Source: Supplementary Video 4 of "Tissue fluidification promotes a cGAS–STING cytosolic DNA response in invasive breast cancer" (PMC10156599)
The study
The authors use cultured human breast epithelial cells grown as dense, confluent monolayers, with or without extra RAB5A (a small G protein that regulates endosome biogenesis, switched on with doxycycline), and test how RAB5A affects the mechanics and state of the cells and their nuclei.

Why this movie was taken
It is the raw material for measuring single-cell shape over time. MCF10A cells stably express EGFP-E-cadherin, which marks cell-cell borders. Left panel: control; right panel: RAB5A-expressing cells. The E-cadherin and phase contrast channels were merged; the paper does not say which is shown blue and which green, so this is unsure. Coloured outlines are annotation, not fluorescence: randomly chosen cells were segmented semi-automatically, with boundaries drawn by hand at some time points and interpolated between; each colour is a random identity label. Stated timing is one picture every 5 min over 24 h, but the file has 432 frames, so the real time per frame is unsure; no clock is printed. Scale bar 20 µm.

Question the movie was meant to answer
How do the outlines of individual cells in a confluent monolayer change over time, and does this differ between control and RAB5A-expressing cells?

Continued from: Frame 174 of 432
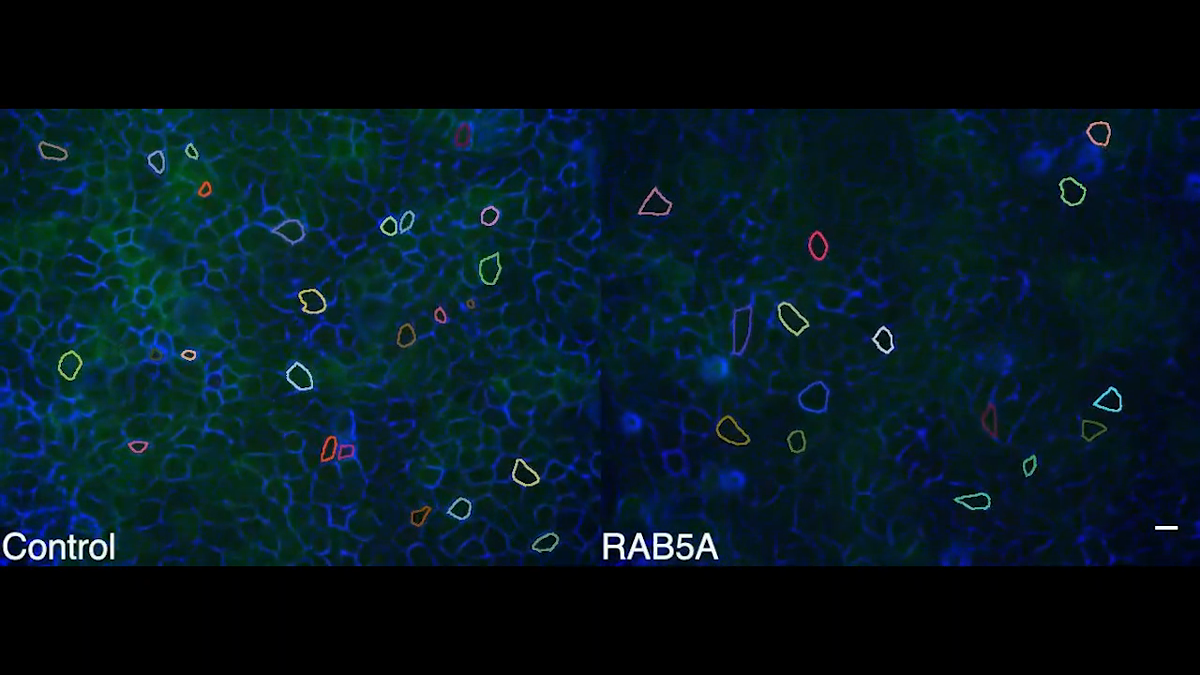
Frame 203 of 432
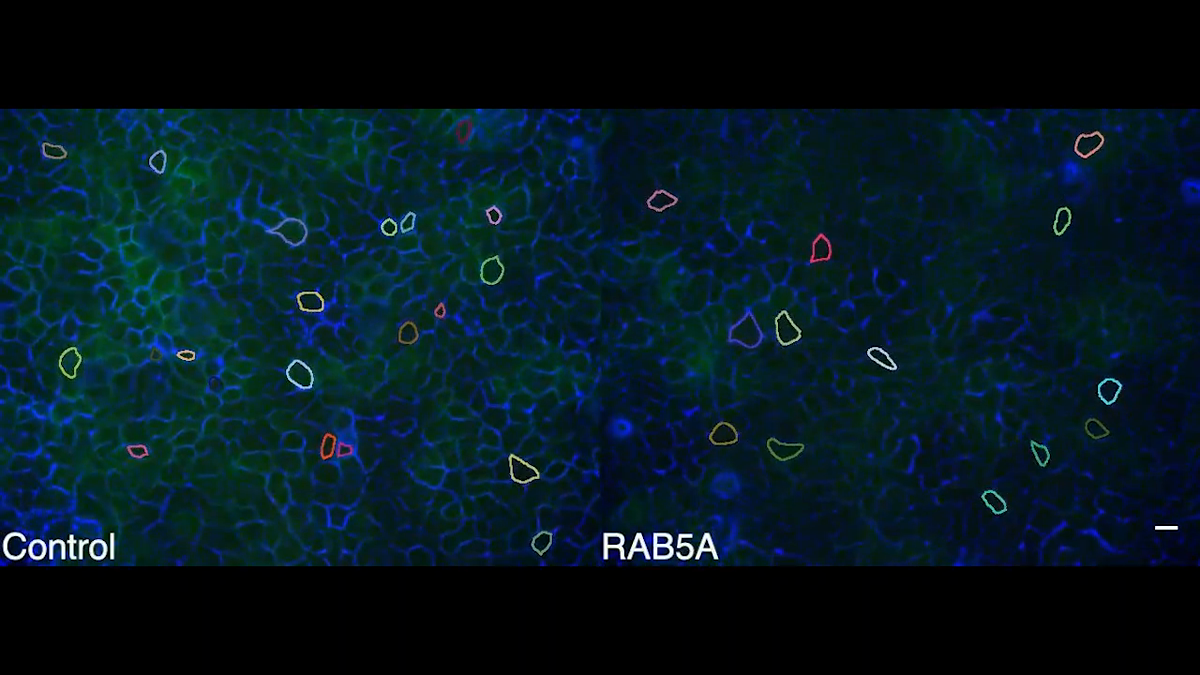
The RAB5A sheet changes heading again. Upper far-side cells move down, one by about a cell width, while neighbours in the lower sheet move outward or up, so this region now converges. Direction reverses within the hour-scale record, again favouring shifting traction.

The long RAB5A cell I described as holding its shape does not: its lower tip retracts late and it broadens into a polygon, narrowing the gap to its neighbour. That tip had pointed toward a bright, rounded body ringed by radiating borders, and it retracts after the body fades. The body may be an extruded cell above the sheet whose surrounding rosette then relaxed, though defocus could explain the fading. Nearby, one pointed cell rounds quickly while another spreads sideways, and a far-side cell pinches to a sliver and reopens. Two RAB5A outlines end without collapse.

Control cells barely translate, with modest rounding and widening. Five outlines end, including a near-dot, but most show no prior collapse, so extrusion cannot be inferred.

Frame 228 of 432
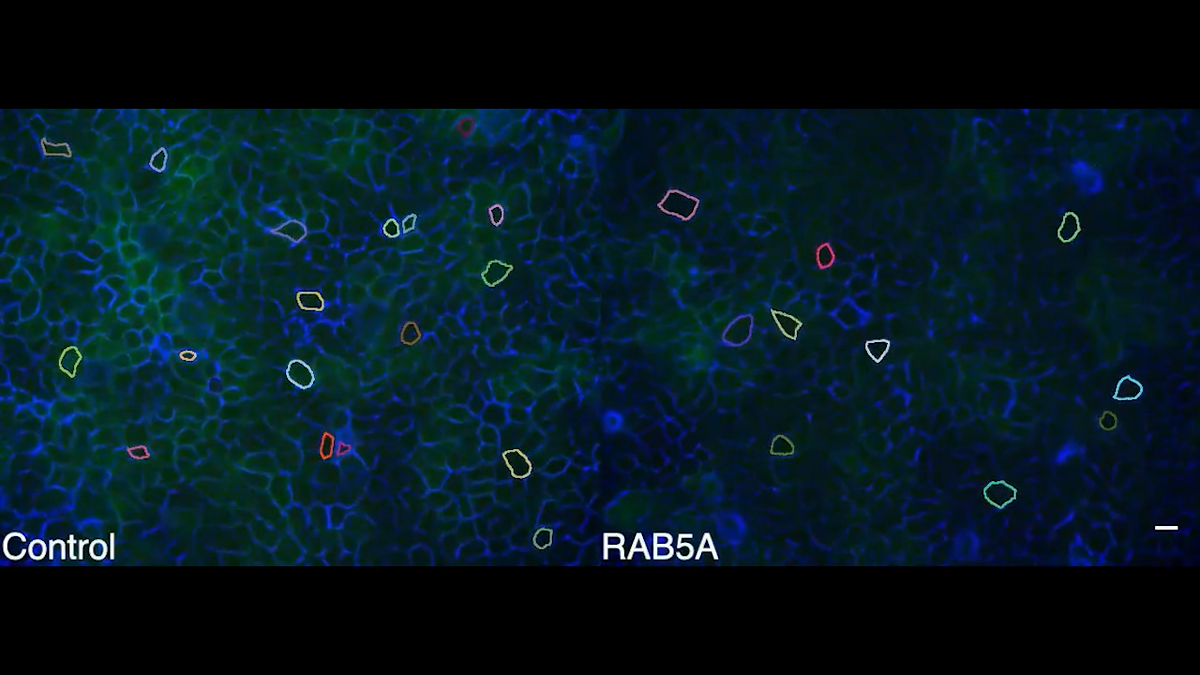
The RAB5A sheet loosens from last interval's convergence. Three far-side cells drift outward, the middle one by nearly a cell width, while a cell near the opposite upper edge moves inward and enlarges. A lower cell broadens to nearly twice its area and then plateaus, as expected if falling lateral compression lets it flatten, though active spreading would look the same.

Elsewhere, RAB5A cells exchange one shape for another with little travel: a narrow diagonal cell opens into a triangle, a crescent becomes compact, and the formerly long cell stretches obliquely again. Local junctional pulling probably drives this without bulk flow.

One far-side RAB5A cell narrows to a bent sliver and loses its outline, and a bright, blurred body appears about a cell width away. Extrusion is plausible, but continuity is not traced. Two other outlines end without collapse.

Control cells remain caged. One round cell becomes angular, a corner cell becomes indented, and a lower cell rounds into an oval. Two small outlines end, fates unknown.

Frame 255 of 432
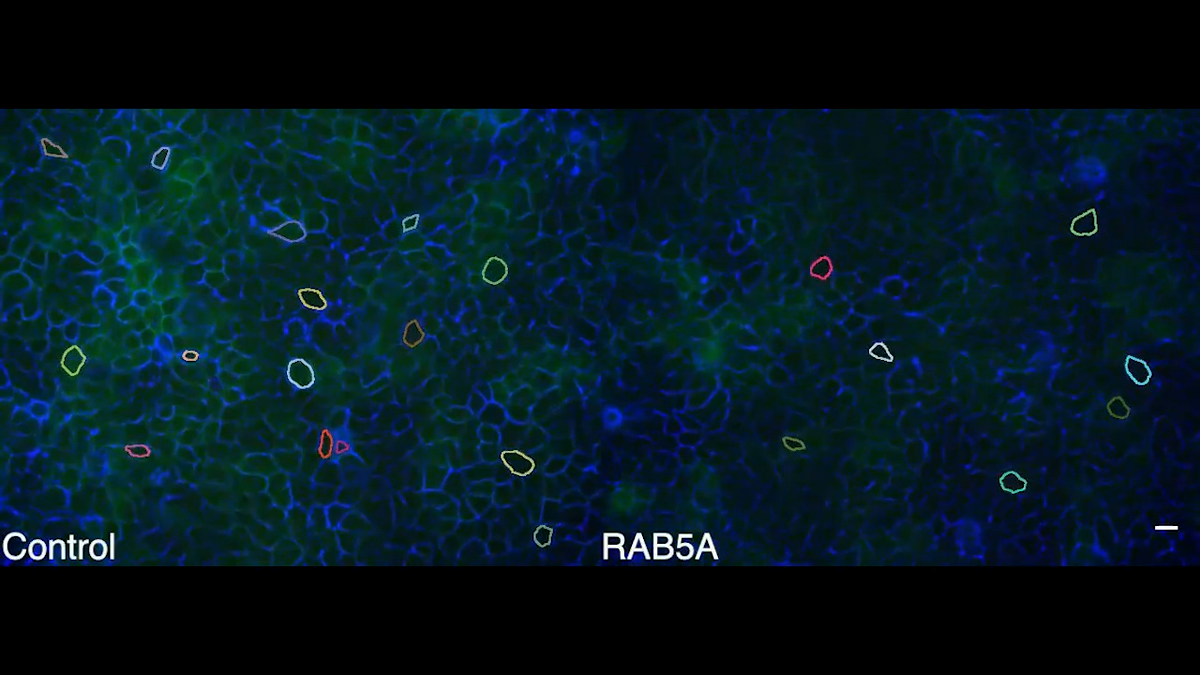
The far-side RAB5A cells now move coherently: all four sampled there drift outward, and the lower three also climb by roughly half a cell width. Shared traction through junctions probably carries them, while a central cell moving downward shows the stream is local.

The bright body beside them contracts from an elongated streak, becomes ring-like, drifts the same way, then blurs and vanishes. Extrusion followed by lifting away from the sheet would explain this, although mitotic rounding remains possible and its origin is untraced.

Deformation within this stream is brief. The lowest far-side cell becomes dented and then rounds again, consistent with transient neighbour pushing or local contraction, while another passes from round to pointed to an upright oval. A central triangle rounds before its outline ends, and the formerly long cell also rounds before ending; neither collapses, so their fates are unknown.

Control cells stay caged, but the recently angular cell regains a round outline and the indented corner cell narrows to a wedge, showing that shape can relax without travel.

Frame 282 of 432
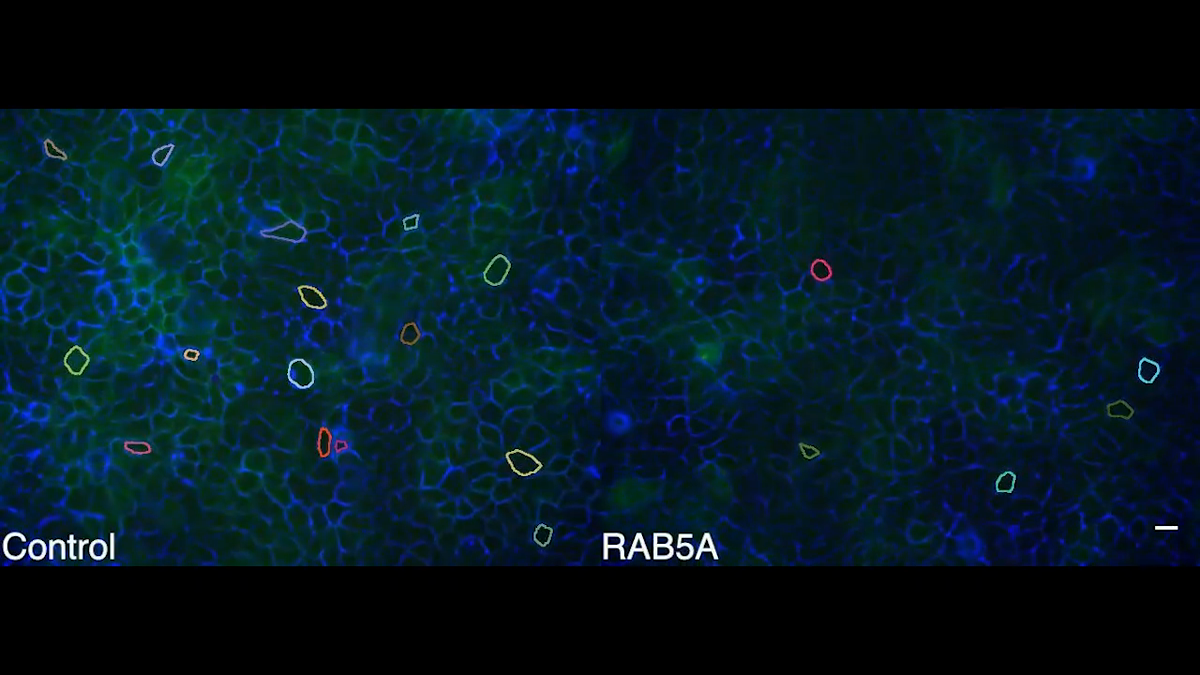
The outward stream at the far side of the RAB5A sheet gives way to a weak opposite one. One outlined cell beside the field edge still moves outward by about half a cell width and then stops, and its neighbour flattens sideways almost in place, but the junctional network further in shifts inward and downward by a fraction of a cell width. The climb has ended, and the lowest cell of that group edges inward, while a small cell on the opposite lower side travels nearly a cell width toward it. Traction shared through junctions is therefore short-lived, probably because local pulling directions keep changing.

Shape keeps changing as flow slows. The stalled cell draws out a pointed corner, becomes four-sided and then rounds, and the inward-moving cell narrows upright. The travelling cell shrinks to a small triangle, suggesting compression or contraction, though its outline is near tracking precision. An upper cell enlarges and lengthens before its outline ends, and a central outline also ends without collapse, so neither supports extrusion.

Control cells remain caged and every outline persists. A round cell stretches into an oval and a pointed one extends its tip, slow deformations without neighbour-scale travel.

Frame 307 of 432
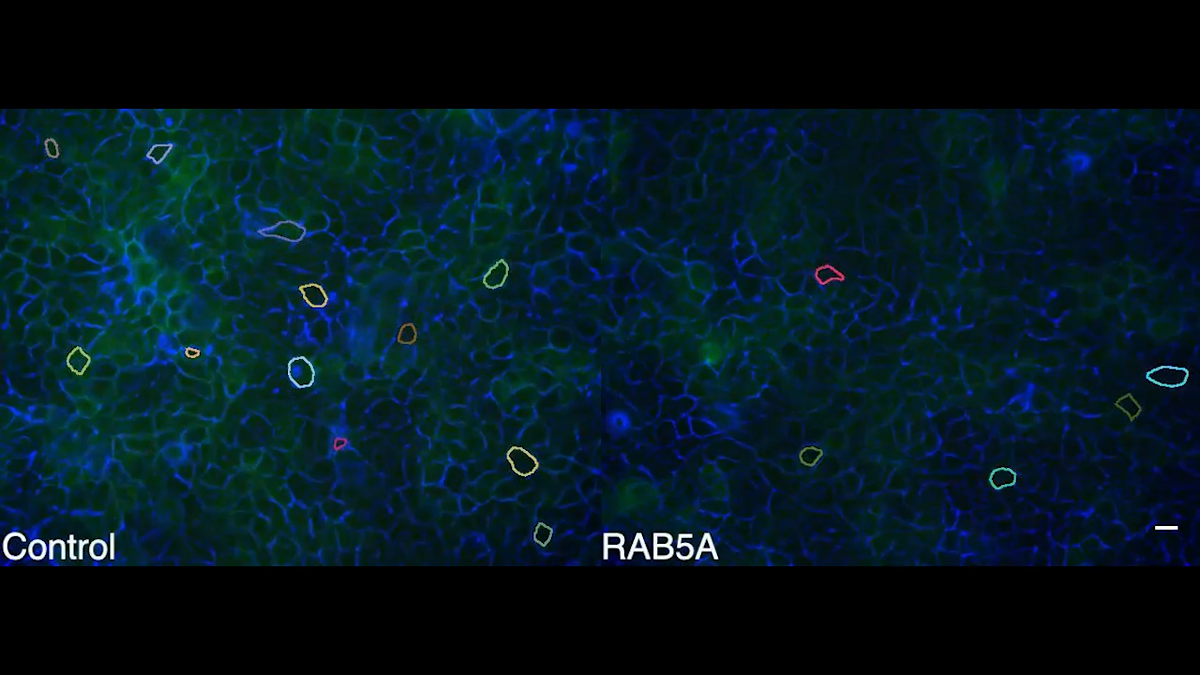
Two far-side RAB5A cells beside the field edge are drawn outward again, but the junctional network further in barely moves with them, so this is a local pull rather than a return of the stream. The leading cell travels nearly a cell width while passing from four-sided to a long lateral oval with clearly greater area. Its nearest neighbour follows about half as far and turns from sideways-flattened to upright. Traction from cells beyond the field or the leader's own spreading could stretch it outward, with reduced height supplying the extra area.

The small RAB5A triangle reopens into a rounded polygon, supporting reversible compression or contraction over extrusion. Another cell rounds and widens almost in place, while a central cell grows a pointed corner and drifts slightly toward that side, perhaps pulled at one junction. A ring-like body elsewhere in this sheet stays rounded and stationary throughout, which fits a dead or extruded cell better than brief mitotic rounding.

Control cells remain caged. The largest sampled one loses its pointed tip late and rounds, and an upper corner cell shortens into a small oval. Three outlines end without collapse, so their fates are unknown.

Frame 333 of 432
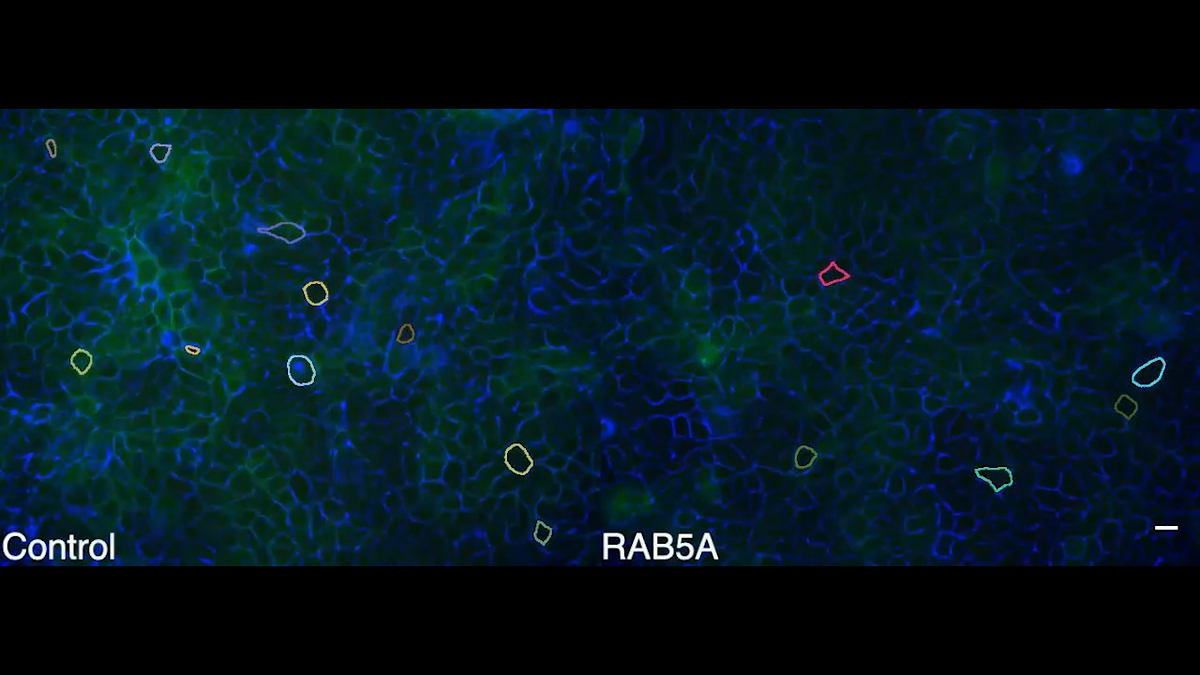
The leading far-side RAB5A cell reverses, moving inward by over half a cell width after holding its place early on. As it returns, its long axis swings from lateral to oblique. Its nearest neighbour barely travels, becoming compact after a brief indented phase. Local pulling directions have probably changed again, so the outward stream was not lasting.

A lower RAB5A cell stays rounded, then quickly draws out a corner and becomes roughly triangular, while the central cell enlarges and grows a sharp peak that partly relaxes. Tension concentrated at a few junctions could pull out such corners. The ring-like body by the inner edge, which I called stationary, drifts to that edge and is largely lost from view, so its fate is unknown.

Control cells remain caged: two angular ones round, one narrows and another lengthens its tip. Two outlines end. One shows no collapse; the other was already tiny, compatible with extrusion or a tracking limit.

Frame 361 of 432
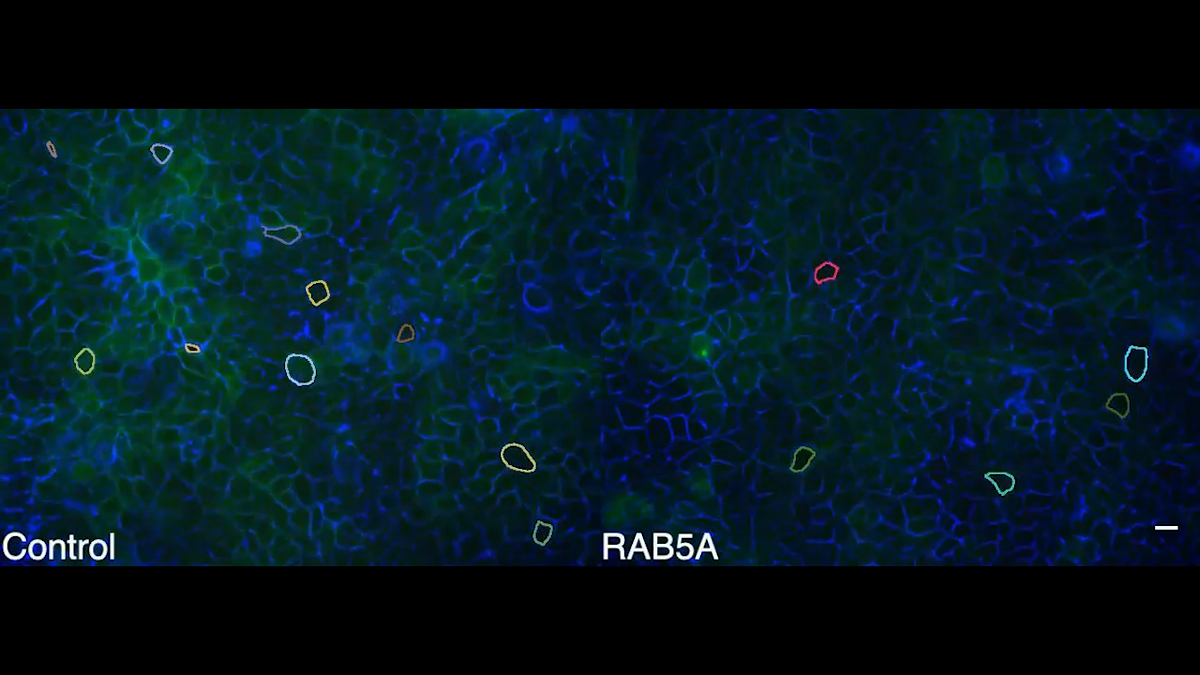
The far-side RAB5A cells continue the inward reversal: the leader shifts inward and toward the upper edge by about half a cell width, while its neighbour follows only slightly and enlarges a little. The leader briefly pulls out a pointed end, rounds quickly, then lengthens upright, so its oblique axis was transient. Passing through a round stage suggests that one pull relaxed before another pull or squeeze took over, rather than the cell simply rotating. A triangular cell lower down edges outward and its trailing tip retracts, so local traction still differs between nearby cells.

The central RAB5A cell loses its remaining peak early and becomes a smaller, rounded oval, consistent with the suggested junctional tension relaxing. Another cell narrows almost in place.

Control cells stay caged but keep deforming: a large one stretches laterally, one rounds less and becomes angular, and the pointed cell's tip bends, then blunts. All sampled outlines persist in both sheets, so nothing here supports extrusion among them.

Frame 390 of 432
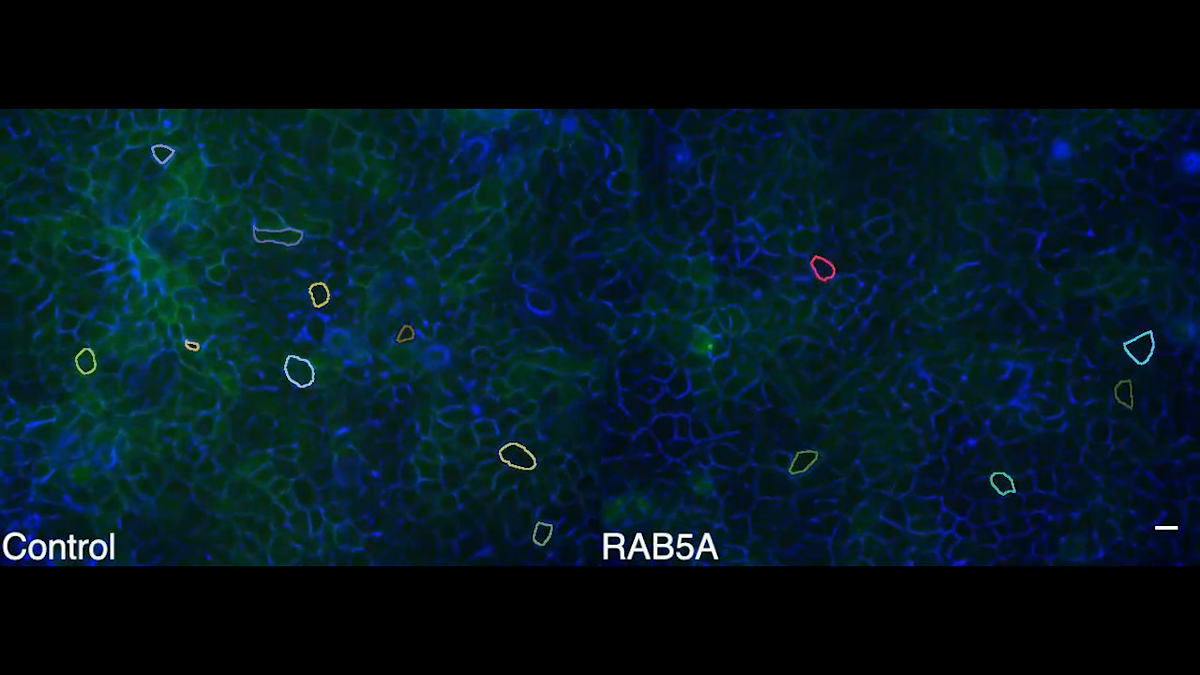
The far-side RAB5A pair stops its inward reversal and climbs toward the upper edge while edging outward, each by about half a cell width. Both cells do this together, so they probably share traction through their junctions. The climb fades midway, and deformation then replaces travel: the leader shortens from an upright oval to a rounder one, then quickly pulls out corners into a wedge, while its neighbour narrows upright. Tension at a few junctions could deform a cell whose surroundings have stopped flowing.

The lower triangular RAB5A cell first keeps its point, then becomes a compact polygon, so its corner was as transient as earlier ones. The central cell passes from a lateral oval through a round stage to an oblique one, again consistent with one pull relaxing before another begins.

Control cells remain caged, but the pointed cell lengthens into a blunt lateral strip with one drawn-out corner, showing that marked stretching does not require RAB5A expression. Its narrow end had lain between two bright rounded bodies. Early in the interval the lower one disappears and the upper one shrinks away, and within a few pictures that end broadens and reaches toward where they were. The cell is probably filling or being pulled into space left by dying or extruded neighbours, although what the bodies are is not established. A tiny control sliver loses its outline without further collapse, fate unknown.

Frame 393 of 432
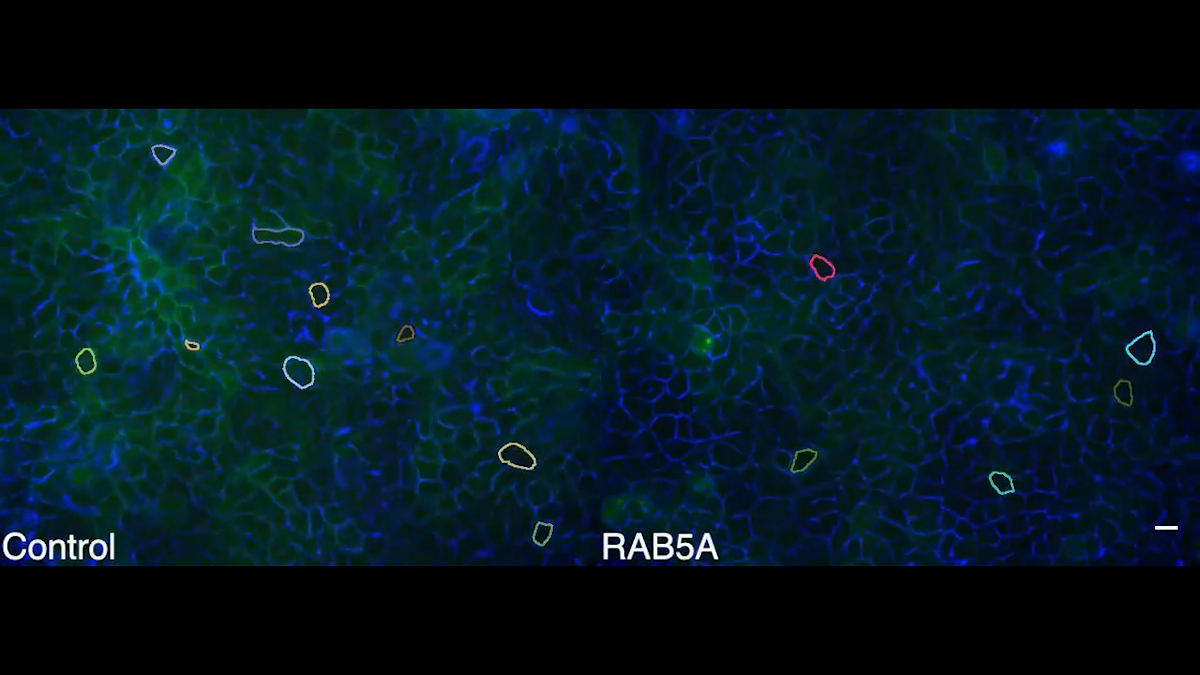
Neither monolayer visibly reorganised over this short interval. In the RAB5A sheet, the far-side leader edges outward by a small fraction of a cell width and keeps its wedge shape, while its neighbour becomes slightly rounder. Both changes are near outline precision, so they neither extend nor end the recent local flow.

The control sheet briefly flips to another arrangement and then returns: the blunt strip becomes pointed, a rounded cell becomes squarer, and bright bodies reappear together. Jammed cells could not plausibly deform and recover in such abrupt, synchronised steps across the sheet. The flipped picture closely matches the control sheet around frame 350, so one earlier picture has been misplaced here and no shared contraction occurred. The sequences on either side are continuous, so the strip shape and its earlier gradual formation stand.

The tiny sliver whose outline I reported lost also reappears and vanishes with this flip, as expected for an earlier picture, so this says nothing new about its fate.

